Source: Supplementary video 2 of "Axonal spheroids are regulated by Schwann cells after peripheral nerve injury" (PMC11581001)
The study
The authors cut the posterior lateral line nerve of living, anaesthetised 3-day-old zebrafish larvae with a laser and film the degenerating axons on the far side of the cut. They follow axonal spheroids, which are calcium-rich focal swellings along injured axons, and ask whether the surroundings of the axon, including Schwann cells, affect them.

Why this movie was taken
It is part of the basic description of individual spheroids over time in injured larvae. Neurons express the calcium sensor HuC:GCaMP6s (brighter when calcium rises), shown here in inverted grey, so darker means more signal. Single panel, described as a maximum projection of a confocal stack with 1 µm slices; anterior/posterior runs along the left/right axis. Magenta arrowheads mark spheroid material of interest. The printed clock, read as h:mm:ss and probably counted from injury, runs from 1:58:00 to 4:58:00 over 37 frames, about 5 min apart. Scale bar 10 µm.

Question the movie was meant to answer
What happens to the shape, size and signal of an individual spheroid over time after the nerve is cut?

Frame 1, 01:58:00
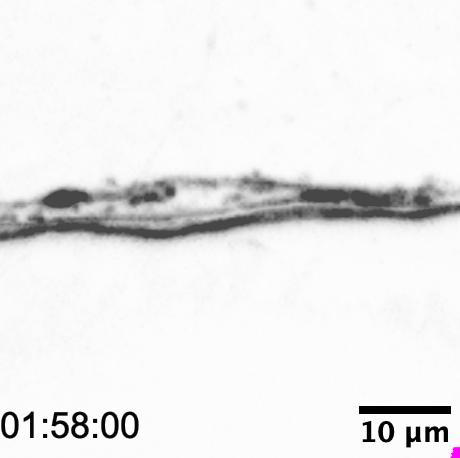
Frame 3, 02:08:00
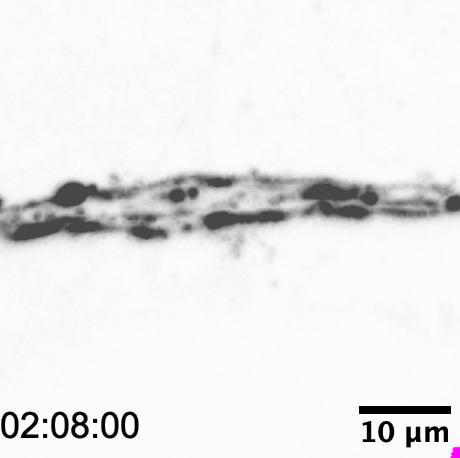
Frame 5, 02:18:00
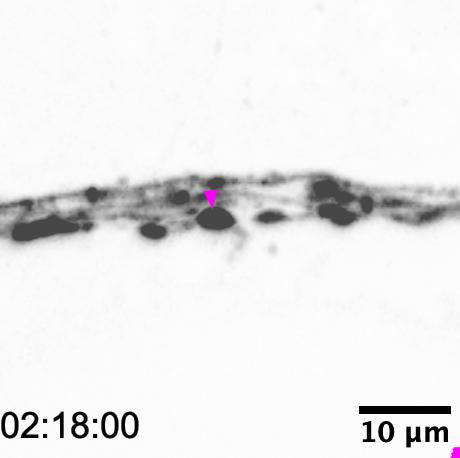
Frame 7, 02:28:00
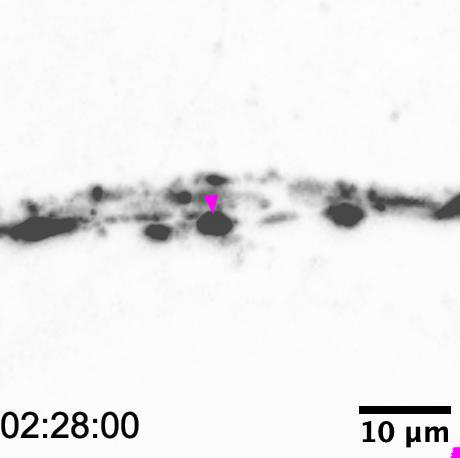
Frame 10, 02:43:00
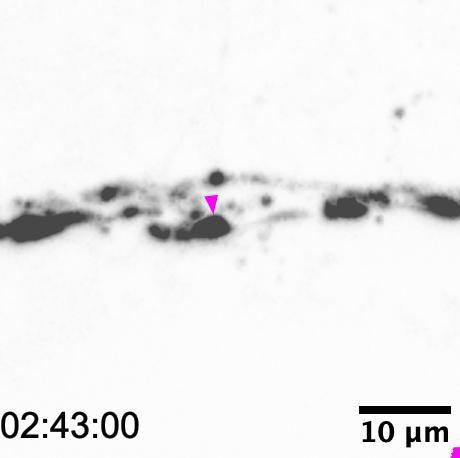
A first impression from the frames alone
The spheroid that disappears uniformly does so as nearby thin strands become more strongly labelled. Frames: the large spheroid is saturated at 2:13 and gone at 2:18. At 2:18 the thin strands on that side of the nerve look darker and more continuous than at 2:13, including near the spheroid's former place, and by 2:23 most are patchy. The notes favour membrane rupture. Inference: the spheroid may have drained into its own axon, or its calcium and sensor may have been redistributed, or a second set of axons had its calcium rise in this interval and then fragmented, repeating the calcium-before-breakup order seen in the nerve-edge axon. Any of these changes the reading of 'uniform disappearance'.

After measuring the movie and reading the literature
Vanishing nerve swelling; one strand brightened alongside
When one large calcium-rich swelling on a cut zebrafish nerve vanished between two frames, one nearby thin strand got brighter, but it had already begun to brighten, and in two other movies strands brighten as often beside swellings that stay, so the movie does not show that the swelling emptied into its axon.

After a nerve is cut, its axons swell into calcium-rich spheroids and break up at different times. The first reader saw a large upper-edge spheroid vanish between 2:13 and 2:18 as thin strands seemed to darken, and asked whether it had drained into its axon.

Some tests cannot be run: strand and spheroid cannot be assigned to one axon, the display is saturated, and frames are five minutes apart. Cause is therefore untested, and everything about this spheroid rests on one case.

The vanishing is genuine. The spheroid grew from 574 to 803 near-saturated pixels and was gone in the next frame, with no local shift. It is the spheroid marked in Supplementary video 3, the same recording.

The darkening holds for one of five upper-edge segments. The left flank reads 0.46, 0.53, 0.64, 0.71, then 0.83 of saturation at 2:18, and then breaks up; the other four are flat or lower. The rise began before the loss, although coarser measures make the final step the largest (+0.14 after +0.03; 119 units after 27). The line across the former site was hidden by saturation beforehand. The left strand gained 119 units while the spheroid lost at least 587.

If spheroids generally emptied into their axons, flanks should brighten when they vanish. One flank rose in 6 of 17 events in movie 6 and 10 of 22 in movie 7, against 7.4 and 11.1 expected from time-matched blobs that persisted. This shows no excess, though the automatic events mix several fates. Against my reading, most other risers had no clear rise in the step before (4 of 16 did), and two inspected cases resembled the finding.

The simpler account is the ordinary order of degeneration. The lower axon rises from 0.16 to saturation between 1:43 and 1:53, then beads; an upper axon looks bright at 1:33-1:38 and is broken by 1:48. The paper's Fig. 1c shows the same calcium-then-perforation order. The left strand fits it, by inference.

The paper reports uniform disappearance with loss of cytoplasm and proposes rupture or engulfment. Spheroid rupture in culture and calcium influx before fragmentation are published. What is left is one coincidence in time. One-sided drainage stays possible, at about one in ten, because the strand seems to taper into the spheroid. A small body also remained afterwards, so even 'uniform' may be generous here. Unsaturated stacks at seconds per frame with a cytosolic reference would decide.

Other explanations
1. One-sided drainage or redistribution into its own axon (about 0.14). For: left strand gains 119 units and a patch there saturates; step is largest at the loss. Against: rise starts earlier; gain is at most a fifth of an underestimated loss; no gain on the right; no excess in movies 6 and 7. Projection does not conserve mass and GCaMP is not a volume marker, so not excluded.

2. Rupture lets calcium into the parent axon, which brightens and breaks up (about 0.11). For: patchy by 2:23. Against: rise precedes the loss; no excess over controls. Five-minute frames cannot order the final events.

3. Unmasking: removing a saturated spheroid reveals a strand already bright (about 0.08 as the whole account, a likely contributor at the former site). For: site saturated until 2:13. Against: it does not explain the left flank.

4. Focus, drift or gain artefact (about 0.02). Against: stable registration and background; other segments fall while one rises.

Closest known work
Nearest: PMC11581001 (opened, passages and figures): same recording and spheroid. It reports uniform disappearance and a calcium transient before perforation. What is left over is only the timing of one strand's brightening against one disappearance, which is not above chance in two other movies.

PMC7508847, Yong 2020 (opened, passages): spheroids on injured mouse axons in culture gain calcium, rupture and release material outside before catastrophic degeneration. Same: spheroid loss before breakup. Differs: in vitro, dextran entry.

PMC8612704, Ko 2021 (opened, passages): single-axon imaging orders calcium influx before membrane failure and fragmentation, with absolute timing differing widely between axons. Differs: mouse culture, not about spheroids.

PMC8973397 (abstract only): calcium rise just before fragmentation. PMC549193 (abstract only): axon degeneration is asynchronous.

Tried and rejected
Column sums were dominated by saturated spheroids. Fixed-box means excluding saturation were flat from 2:13 to 2:18 (0.32 to 0.31; 0.46 to 0.45): this goes against any brightening, but the masked area changes; ridge tracing replaced them.

First event scan used a wrong saturation level in two movies and found no blobs. Ring scan corrected in a check: 6 of 19 and 9 of 33 events rise, medians -0.03 against 0.00 and +0.01 for persisting blobs; it recovers the 2:13 event (0.37, 0.43, 0.46). Rings could dilute a one-sided effect, so flanks were measured separately; the first version lost some controls to empty windows and was corrected in a check, which also recovers the 2:13 event (+0.14).

Automatic events mix disappearance, breakdown and motion. Six were checked by eye; in two (movie 7 frames 18-19, movie 6 frames 13-14) strands looked darker afterwards.

Two searches for the zebrafish calcium-wave paper did not return it; not relied on.

